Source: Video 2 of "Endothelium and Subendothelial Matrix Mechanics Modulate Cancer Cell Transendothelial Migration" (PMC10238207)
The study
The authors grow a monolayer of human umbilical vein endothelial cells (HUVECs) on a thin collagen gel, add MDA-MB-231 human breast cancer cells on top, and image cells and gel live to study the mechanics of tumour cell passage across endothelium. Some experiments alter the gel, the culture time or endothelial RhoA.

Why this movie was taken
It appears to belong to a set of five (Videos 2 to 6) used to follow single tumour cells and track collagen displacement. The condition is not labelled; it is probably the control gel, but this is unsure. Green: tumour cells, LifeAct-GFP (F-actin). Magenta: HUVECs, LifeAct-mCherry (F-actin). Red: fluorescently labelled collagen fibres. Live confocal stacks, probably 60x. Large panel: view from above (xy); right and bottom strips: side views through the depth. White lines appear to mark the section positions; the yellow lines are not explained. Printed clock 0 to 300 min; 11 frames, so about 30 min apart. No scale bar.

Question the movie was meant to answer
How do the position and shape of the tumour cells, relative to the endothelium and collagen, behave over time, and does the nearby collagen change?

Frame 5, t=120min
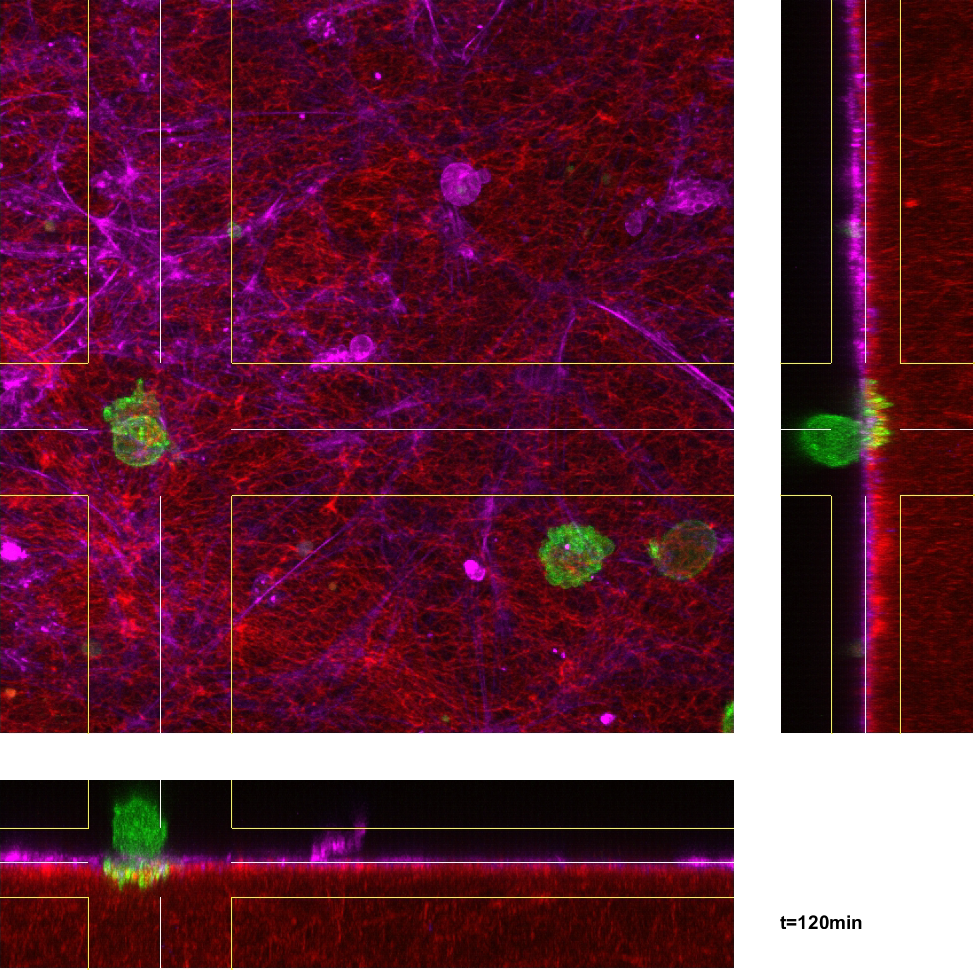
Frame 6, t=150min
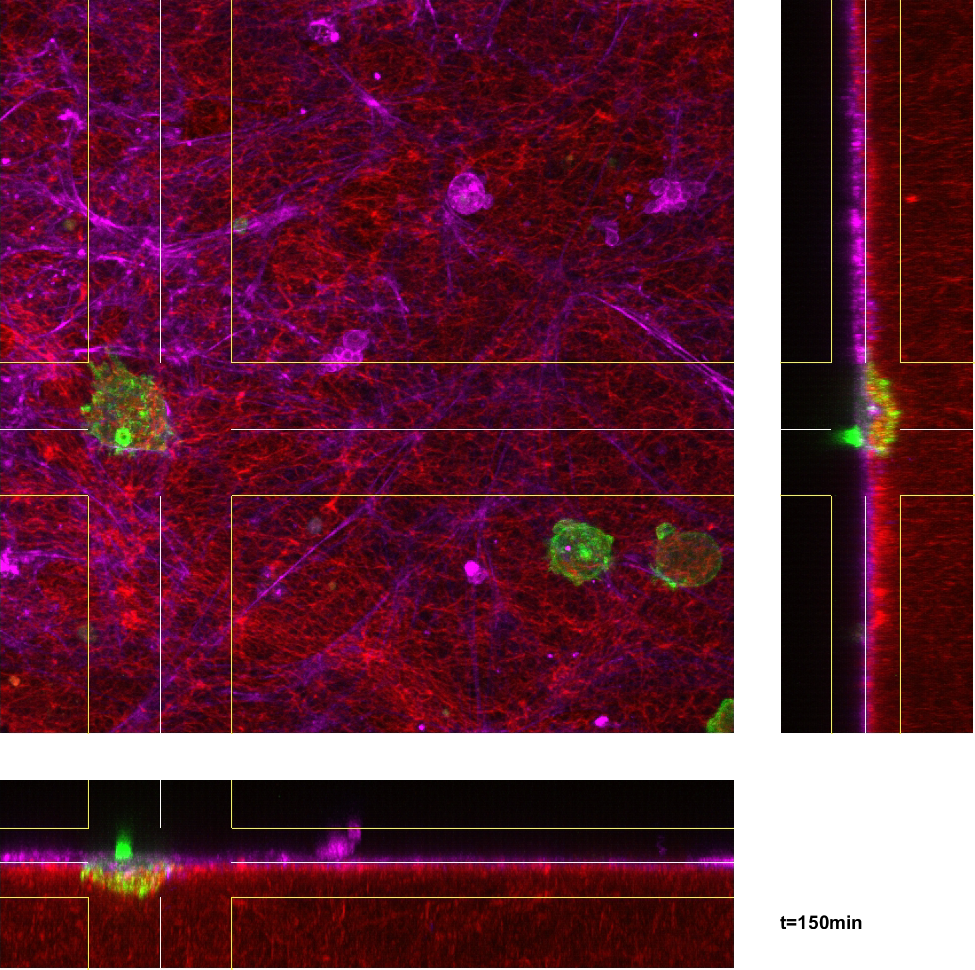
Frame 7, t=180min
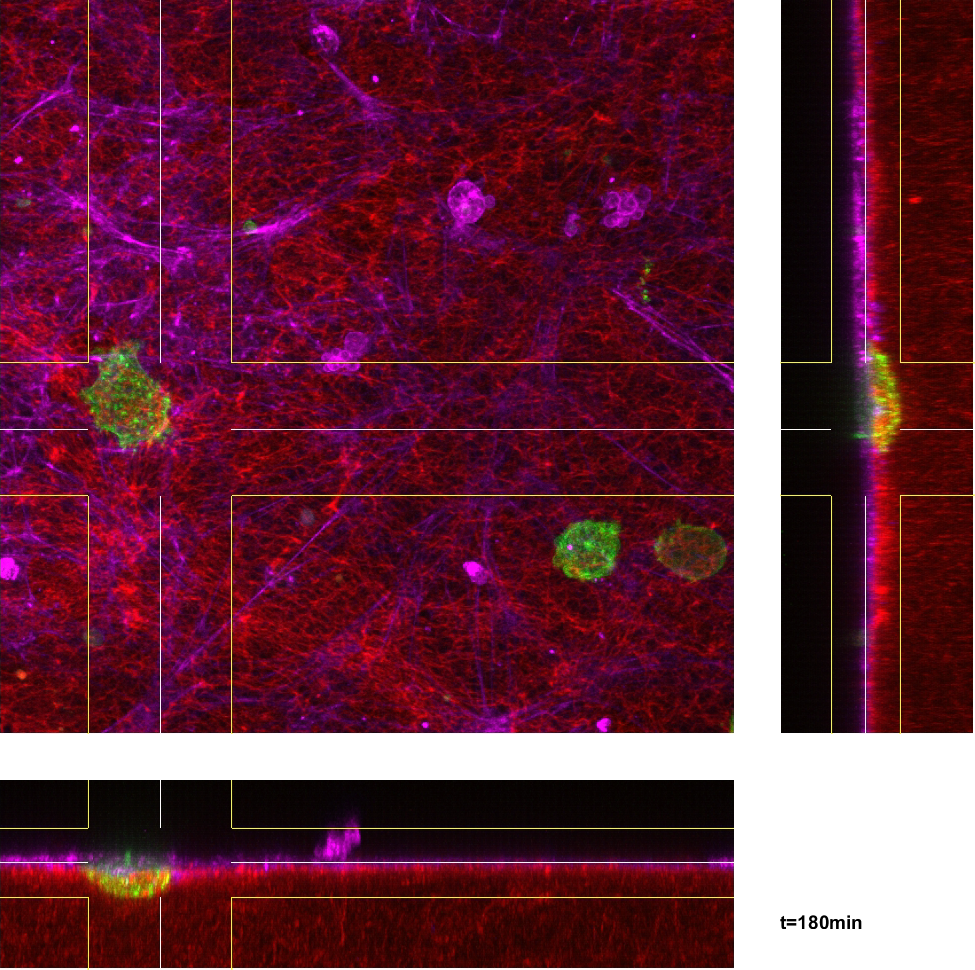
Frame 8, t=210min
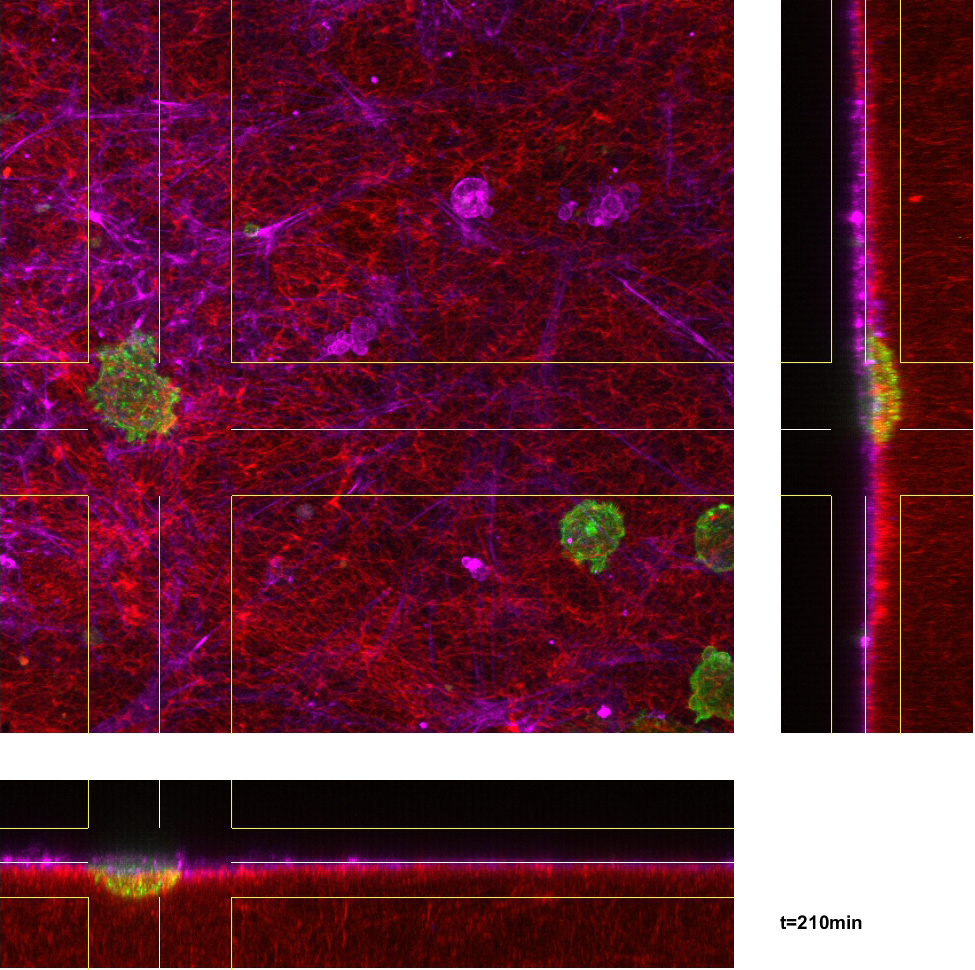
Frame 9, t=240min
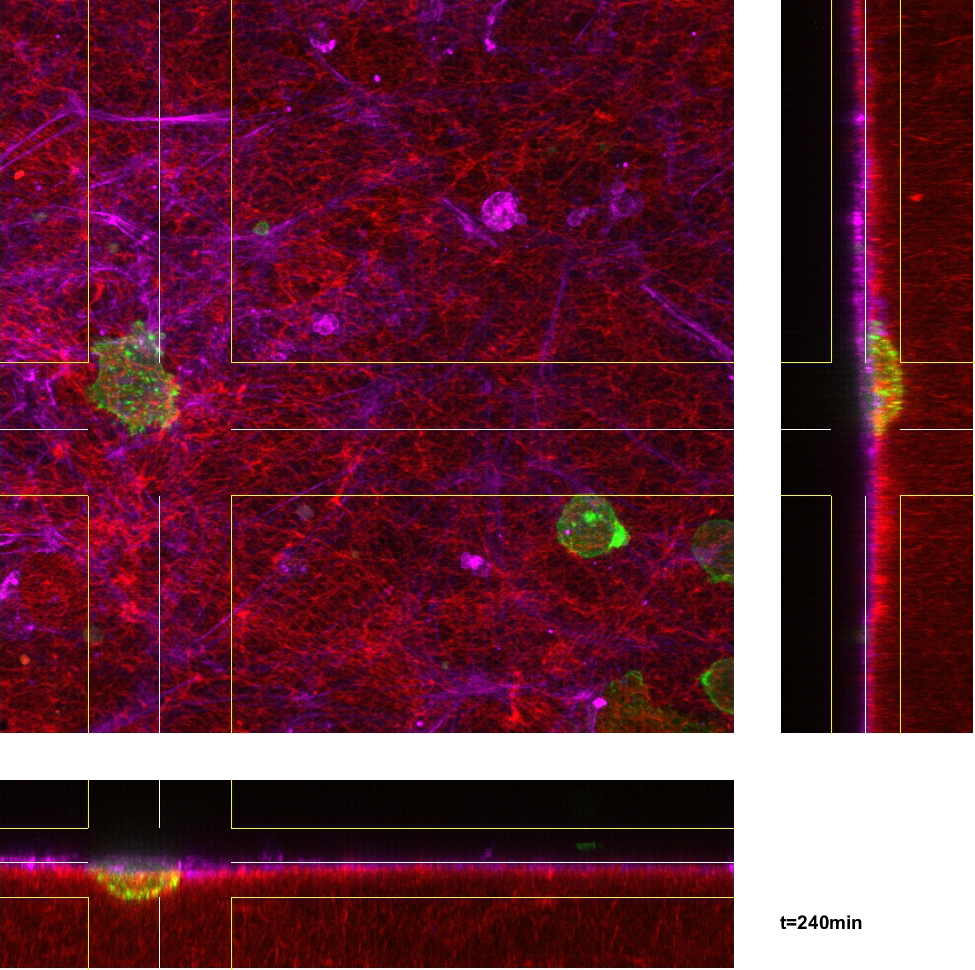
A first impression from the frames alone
The crossed cell is not fully paused: its front advances first while its rear stays at the entry site, then the whole lens creeps along the endothelium-collagen interface. In the side view, the leading edge of the foot extends from 120 to 180 min while the trailing edge barely moves. After the lumenal tail is gone, the trailing edge also advances, and the lens keeps moving the same way to 300 min, by roughly half a rounded-cell diameter. The lumenal body and later the stub sit near the trailing end of the foot, so the entry pore appears to be at the cell's rear. The notes stress the lack of deeper movement and call this a pause; in the plane the cell looks like a polarised migrating cell whose rear is released only when the tail leaves the pore. The positions are seen; tethering by the pore is inferred.

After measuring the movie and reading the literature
Crossed tumour cell creeps sideways; gel partly follows
In one filmed breast cancer cell, slipping under the blood-vessel lining was followed by spreading and a slow sideways shift in which the front led, but over half of the rear's movement was shared by the collagen behind it, and the rear edge was not held at the visible entry point.

Does a tumour cell stop once it is under the endothelium? This one does not, but the tests needed to prove a pore tether, a junction marker and a membrane reporter, cannot be run on these files, and the tests that can be run mostly speak against it.

The foot appears beneath the endothelium by 120 min while the rounded body is still above. From 120 to 150 min it grows at both ends: the front gains 13.5 px and the rear moves 11.5 px backward. Then the front leads, by 20 px against 5, and after 180 min both ends advance in the same direction until 300 min. From 150 min area is nearly constant while the centroid shifts 0.63 of a rounded-cell diameter. Eight of ten edge settings agree on the rear; the two lowest thresholds fail there. Stage drift of about 5 px is real but does not remove the motion.

The gel qualifies the story. All 24 tracked points behind the cell slide the same way, about 20 px after drift correction between 150 and 300 min, while collagen ahead barely moves on this axis. So about 20 of the rear's 34.5 px is shared with its substrate, whereas the front gains about 56 px on its own. The flow weakens with depth. Which cell pulls is not tested. Raw gel steps fall after 150 min, as the paper says they should; only the corrected ones do not, so I make no claim against the paper.

The stub sits at y 436 at 150 min and is gone by 210 min, with the rear edge 17-20 px beyond it. The foot therefore straddles the visible entry point instead of being held there.

Video 5 gives an independent case: the front extends first and the lumenal body is gone by 120 min, but the rear remains until 180 min and retracts 82 px by 210 min, with still collagen behind it. That repeats the order, not the proposed timing or the gel movement. Video 3 is untestable for order, and Videos 4 and 6 do not show it. The count is 2 of 5 movies.

The paper pictures these cells in Fig 3b, S16 and S17, including the off-centre stub, the traction asymmetry and the Video 5 tail, but describes spreading, not translocation. T cells are known to crawl beneath endothelium after crossing, and migration beneath has been proposed as a later step for MDA-MB-231. This is a new case of a known behaviour, of modest interest.

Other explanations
(1) Rear tethered by the entry pore and released when the tail leaves. The deciding test, a junction or membrane marker, cannot be run. For: the stub is towards the rear, and the rear starts its larger advance as the stub disappears at 180-210 min. Against: at 120-150 min the rear moves backward; it lies 17-20 px beyond the stub; net of collagen, the 180-210 min step (-6) is not separable from the 240-270 min step (-4). In Video 5 the lumenal body is gone by 120 min (1494 px at 90 min, 7 at 120), yet the rear limit stays at y 246-270 through 180 min and retracts 82 px by 210 min, a lag of at least 60 min. Ordinary adhesion of the rear explains this better. About 10%.
(2) Passive carriage by contracting gel and endothelium. For: over half of the corrected rear motion, and most from 210 to 300 min, is shared with collagen; the pull reaches 150-200 px behind the cell. Against: collagen ahead hardly moves along this axis while the front gains about 56 px; Video 5 moves with no gel flow. As sole cause about 12%.
(3) Drift or display artefact. The stage jumps by about 5 px; the xz strip clips the cell above y 363 and was not used. Correction leaves the motion. Under 3%.

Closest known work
Nearest opened: PMC5810271 (passages read): T cells push protrusions through junctions, cross, then crawl beneath endothelium on glass. Same order of events; differs in cell type, speed and lack of gel movement.
PMC4183660 (opened, passages): MDA-MB-231 incorporates between HUVECs, explicitly not migrating underneath during incorporation; migration beneath is proposed as a second step. Same cell pair.
PMC10605101 (opened, passages): melanoma cells intercalate and the gap stays open, whereas T cells move away underneath.
PMC10238207 (source, opened): same cell, spreading and asymmetric traction.
Not opened, abstract only: PMC8167051 (basolateral neutrophil crawling), PMC10431918 (uropod detachment of extravasating neutrophils).
Left as new: front and rear timing and gel-corrected displacement of one MDA-MB-231 cell just after crossing. Searches were limited to open papers.

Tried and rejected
Dropped from the first version: the suggestion that gel flow contradicts the paper's fall after 180 min. Behind the cell, raw steps do fall after 150 min (-5, -9, then -1, -4, -5.5, -1, -4); only the drift-corrected ones stay up (-3.4, -4.5, -1.8, -2.6, -4.5, -6.7, -4.4), so it depends on the reference.
Dropped: 'largest rear release at 180-210 min', within error.
Long-interval registration in the bottom-left window was unreliable. Tracking directly beneath the cell had match scores down to 0.27 and was not used. First stub tracking held a constant 232-px overlay residue; replaced in a check. Lowest yz thresholds failed at the rear. Automatic edges in Videos 3, 4 and 6 were cut by crops or overlay lines. In Video 5 green pixels reappear in the lumen box after 150 min (291-881 px), source not identified, so body loss rests on the 120-min minimum. Deep gel behind the main cell is itself displaced and far-right surface points move by up to 4.6 px per step, so no perfectly still reference exists.

